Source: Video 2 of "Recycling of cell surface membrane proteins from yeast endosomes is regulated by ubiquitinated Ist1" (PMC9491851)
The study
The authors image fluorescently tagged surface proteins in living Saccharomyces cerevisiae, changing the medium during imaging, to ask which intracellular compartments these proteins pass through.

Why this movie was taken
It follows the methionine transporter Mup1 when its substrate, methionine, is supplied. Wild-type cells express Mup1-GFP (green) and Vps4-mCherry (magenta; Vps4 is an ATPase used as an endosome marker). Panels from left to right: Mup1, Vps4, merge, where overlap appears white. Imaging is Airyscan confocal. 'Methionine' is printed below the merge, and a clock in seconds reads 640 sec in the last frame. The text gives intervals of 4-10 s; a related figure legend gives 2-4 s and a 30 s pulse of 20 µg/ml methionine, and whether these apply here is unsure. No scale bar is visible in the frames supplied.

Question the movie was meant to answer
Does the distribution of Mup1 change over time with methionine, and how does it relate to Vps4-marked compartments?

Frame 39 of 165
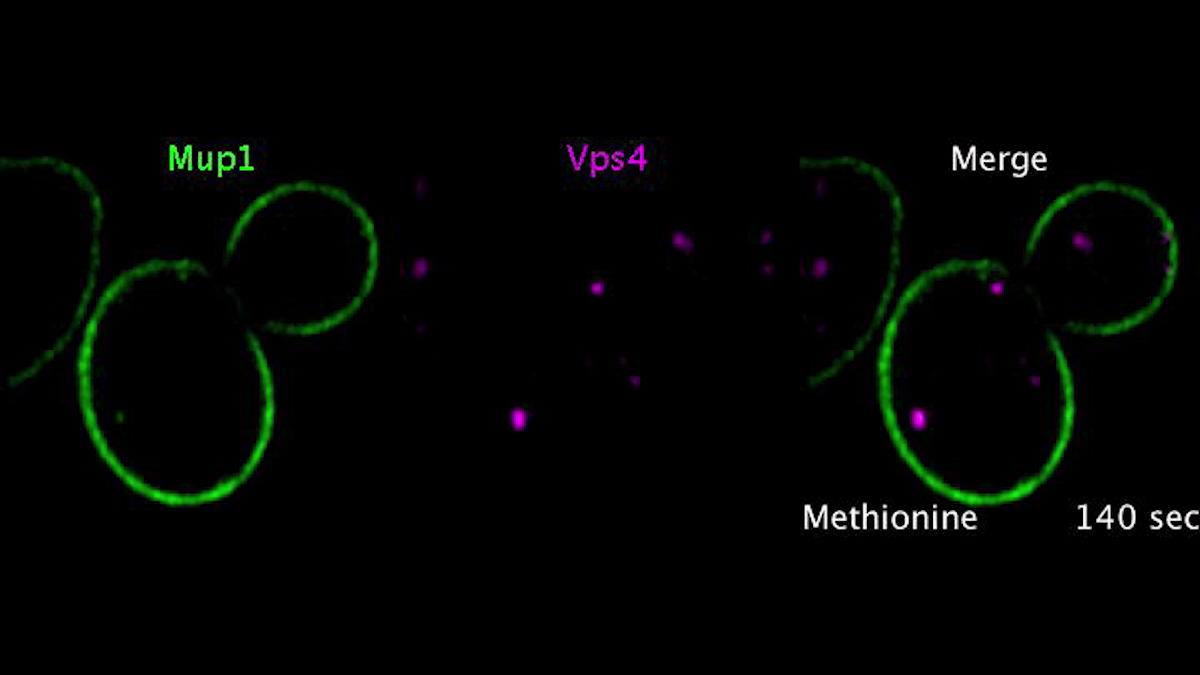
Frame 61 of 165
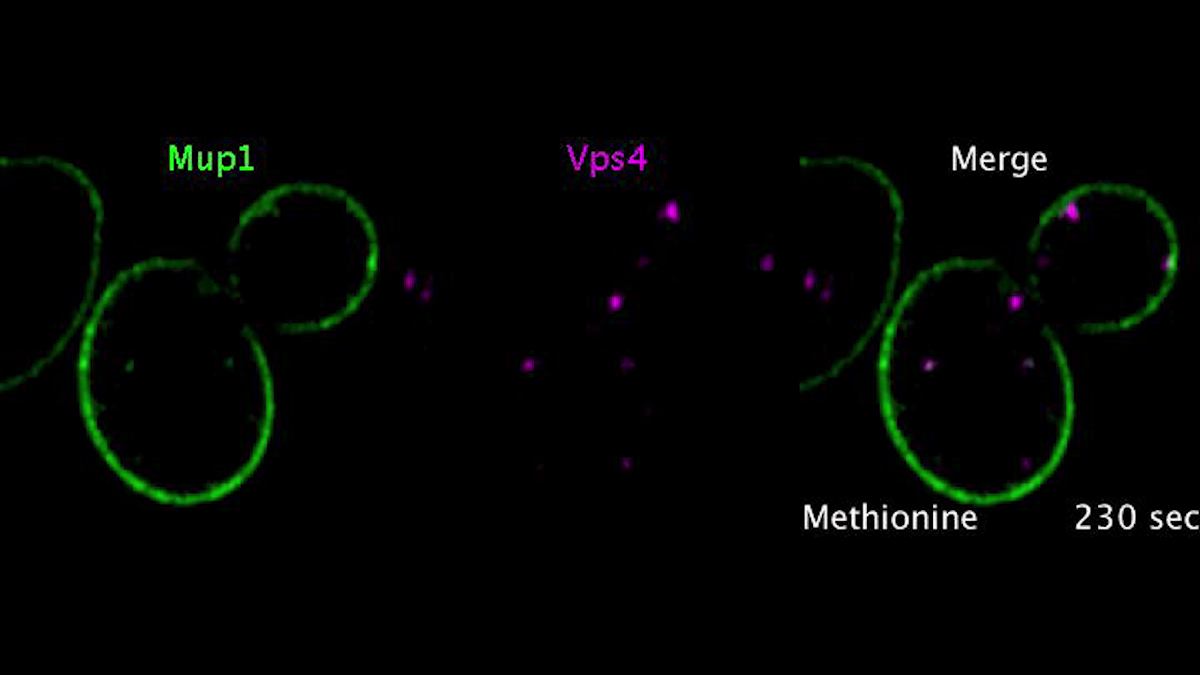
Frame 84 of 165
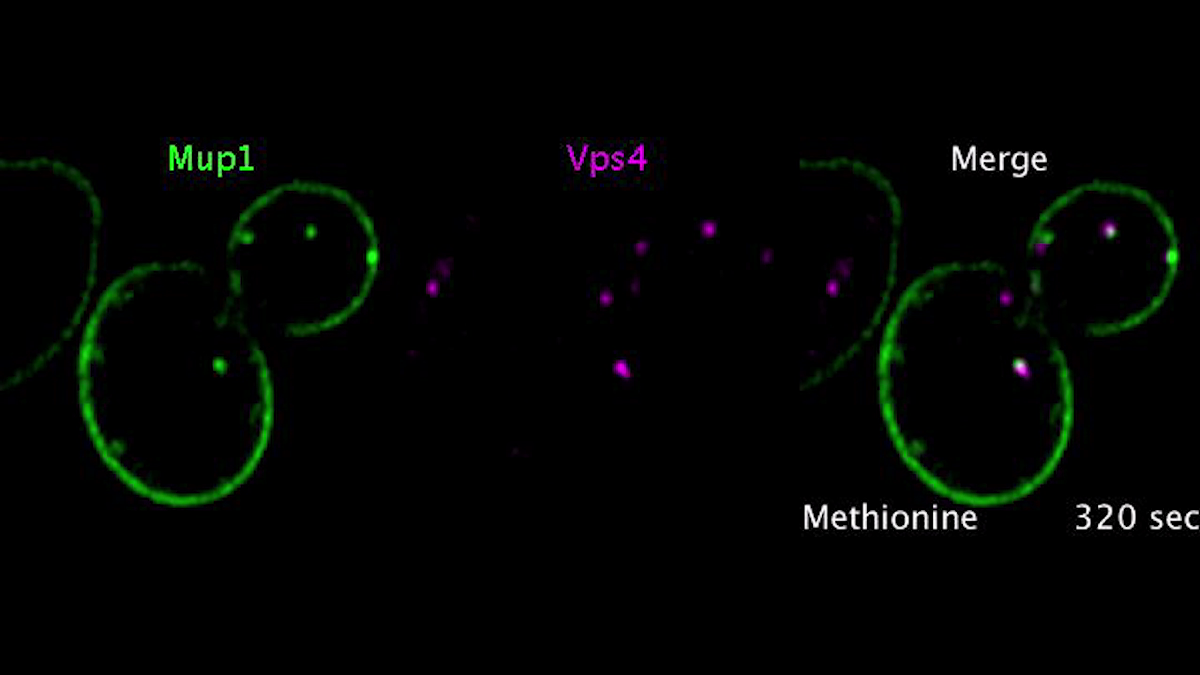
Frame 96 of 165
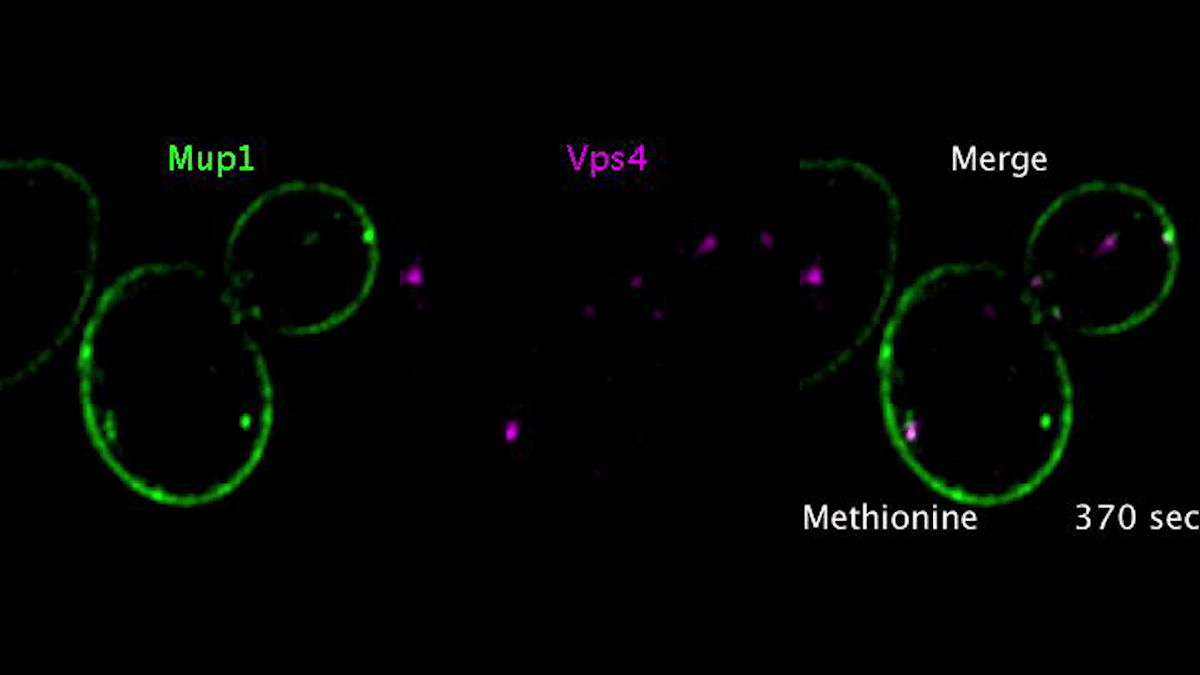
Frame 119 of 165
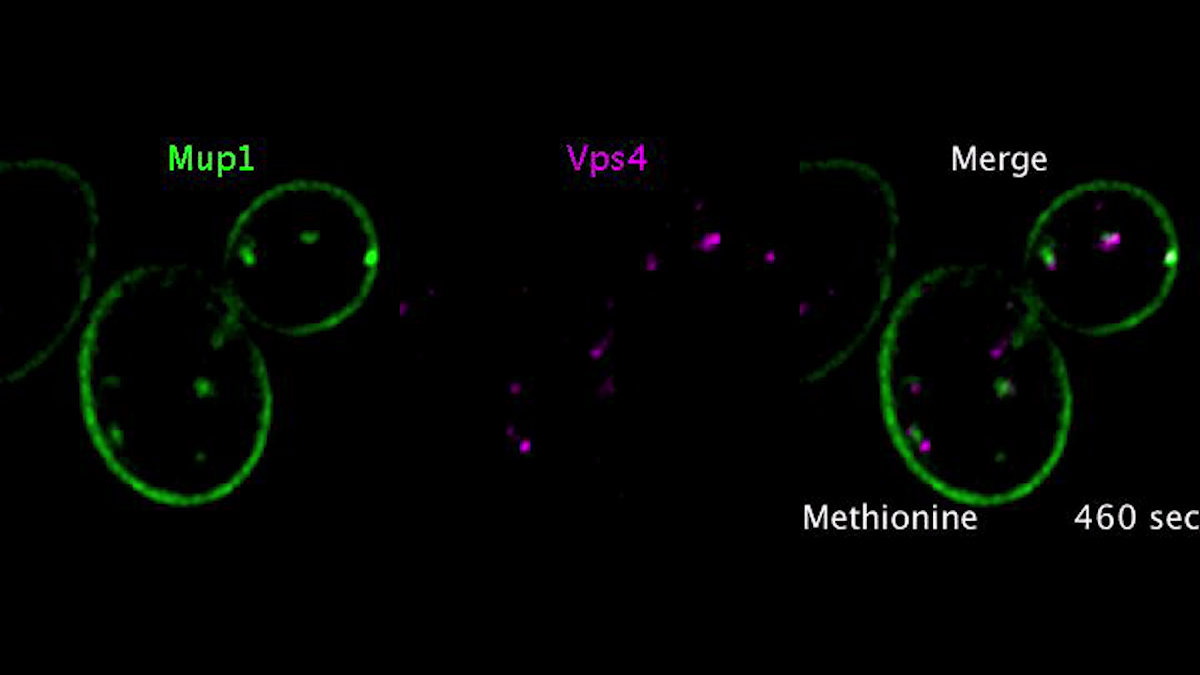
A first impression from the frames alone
A Vps4 site on the bud rim is present before Mup1, then gains Mup1 and keeps it for minutes while sliding along the membrane. Seen: Vps4 returns to one stretch of bud rim from about 90 s, when Mup1 there looks like ordinary membrane. Mup1 then rises from about 170 s. The bright Mup1 spot stays until 640 s and wanders along the rim with Vps4. Inference: a late endosome may be held against the plasma membrane and filled in place, which would shorten the route from surface to endosome. Most other endosomes move out of view within about 10 s, so this long stay is unusual. A membrane domain that attracts Vps4, or a bright endocytic site with a parked endosome, is also possible.

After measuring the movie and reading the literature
A spot under one bud's edge gathers transporter
In one yeast bud, a spot marked by the endosome protein Vps4 lay just under the cell edge, gathered the methionine transporter Mup1 there, and the two then slid together along the edge for about seven minutes; whether the earliest Vps4 signal at that place was the same object cannot be told.

Yeast given methionine pull Mup1 off the surface and send it to endosomes carrying Vps4. The first reader saw one bud-rim site where Vps4 seemed to wait, fill with Mup1, and slide along the membrane.

One caution comes first. There is one site, in 1 of 2 cells measured here, and the waiting part is weaker than it looks. Vps4 appears at 50-60 s after a focus shift, vanishes at 150 s during another, and returns brighter and further inside at 170 s, with a second Vps4 spot nearby at 110-150 s. The place carries Vps4 about two minutes before Mup1; a single continuous object can be followed for only 20-30 s before.

The later part is firm. Mup1 climbs from 190-200 s, is above local rim in all 45 images from 200 s, and is still there at 640 s. The two colours share their path (r 0.98) and their single steps (rho 0.69) over 39 degrees. Such hot rim spots last at most 4 images elsewhere on the two cells. Green is clipped from about 300 s, so later amounts are unknown.

The Mup1 excess is centred 3 then 5 px inside the rim and is wider than it, with Vps4 5-6 px inside; channel offset explains about 1 px. This favours an endosome pressed under the membrane over a membrane domain, from one plane only. Interior Vps4 puncta begin to fill at about 220-230 s, so the filling is ordinary in time. Holding, direct filling and a shorter route are untested. A vacuole squeezing an endosome to the cortex would suffice. A mother Vps4 spot that began under the rim stayed nearly free of Mup1.

I found no repeat in 6 cells of three other movies, though only V4 has the same markers, and it is minutes apart with a bright rim.

The paper reports Mup1 entering Vps4 endosomes, but its Fig. 3E membrane zooms show no Vps4 overlap, and the authors warn about apparent overlap near the membrane from slice thickness. Fig. 4 does not show this site. Cortical Vps4 dots are already reported in 22-34% of untreated cells (PMC7443507). What remains new is one example of a rim-side Vps4 body gaining Mup1 and travelling with it. Z-stacks with membrane and vacuole dyes in many buds would decide it.

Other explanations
1. ESCRT-III/Vps4 assembly on the membrane itself with Mup1 trapped (about 0.2). For: PMC7443507 finds one or two subcortical Snf7/Vps4 dots in 22-34% of untreated wild-type cells; before 150 s the Vps4 spot was closer to the rim (about -3 px, of which about 1 px may be channel offset). Against: later Mup1 excess inside and wider than the rim.
2. Endocytic hotspot or stalled site with a parked endosome (about 0.1). For: Mup1 excess starts near the rim. Against: about 7 min duration and shared steps.
3. Replacement: the 60-140 s Vps4 spot left and another arrived at 170 s, perhaps the upper rim spot seen at 110-150 s (about 0.4, compatible with the endosome reading). For: gap at 150 s, radius shift, brightness jump. Against: same angle, 8-10 degrees before and 4-9 after; the gap coincides with a focus change.
4. Eisosome cluster (below 0.03): described as stable/immobile, and substrate releases transporters from them (abstracts); this spot moves and grows after methionine.
5. Bleed-through, duplicate frames, drift, neighbouring-slice blur as sole cause (about 0.03): bright rim elsewhere gives no red; bud centre is nearly still while the spot moves 50 px.

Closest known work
Nearest opened: PMC7443507 (passages). Same: Vps4 dots at or close to the membrane in untreated wild-type yeast. Differs: stills, no Mup1 filling in passages read. What is left as new: the time order and shared sliding at one such site, n = 1.
PMC9491851 (source, passages and figures): same cells and markers; Mup1 reaches Vps4 endosomes; no lasting rim site described.
PMC4775215 (opened, passages): vesicles and endosomes move on actin cables and can associate stably in pan1-18TA; alpha-factor cargo, no rim-parked Vps4 body in passages read.
Abstracts only: PMC5665648 (ESCRT-III assemblies last 3-45 s with Vps4 exchange; fits flickering Vps4), PMC7338053 (kinetics through prevacuolar endosomes), PMC7659723 (peroxisomes tethered to yeast cortex; precedent, not endosomes), PMC5799302 (transporters leave eisosomes on substrate).

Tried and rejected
Claim of unbroken Vps4 in 59 of 59 images: withdrawn after a check. First mother-spot tracking used a wrong window, redone in a check. Automatic cell finding for rim hot spots found 0 cells even in the main movie, so that result was discarded and replaced by hand-set centres with a passing positive control. A check failed on memory. Amplitude correlation is uninformative because green is clipped. Mother neck-side spot at -10 to 40 s: Mup1 values of 14-41 include nearby rim and Vps4 is missing in several images, so it is used only from 50 s.

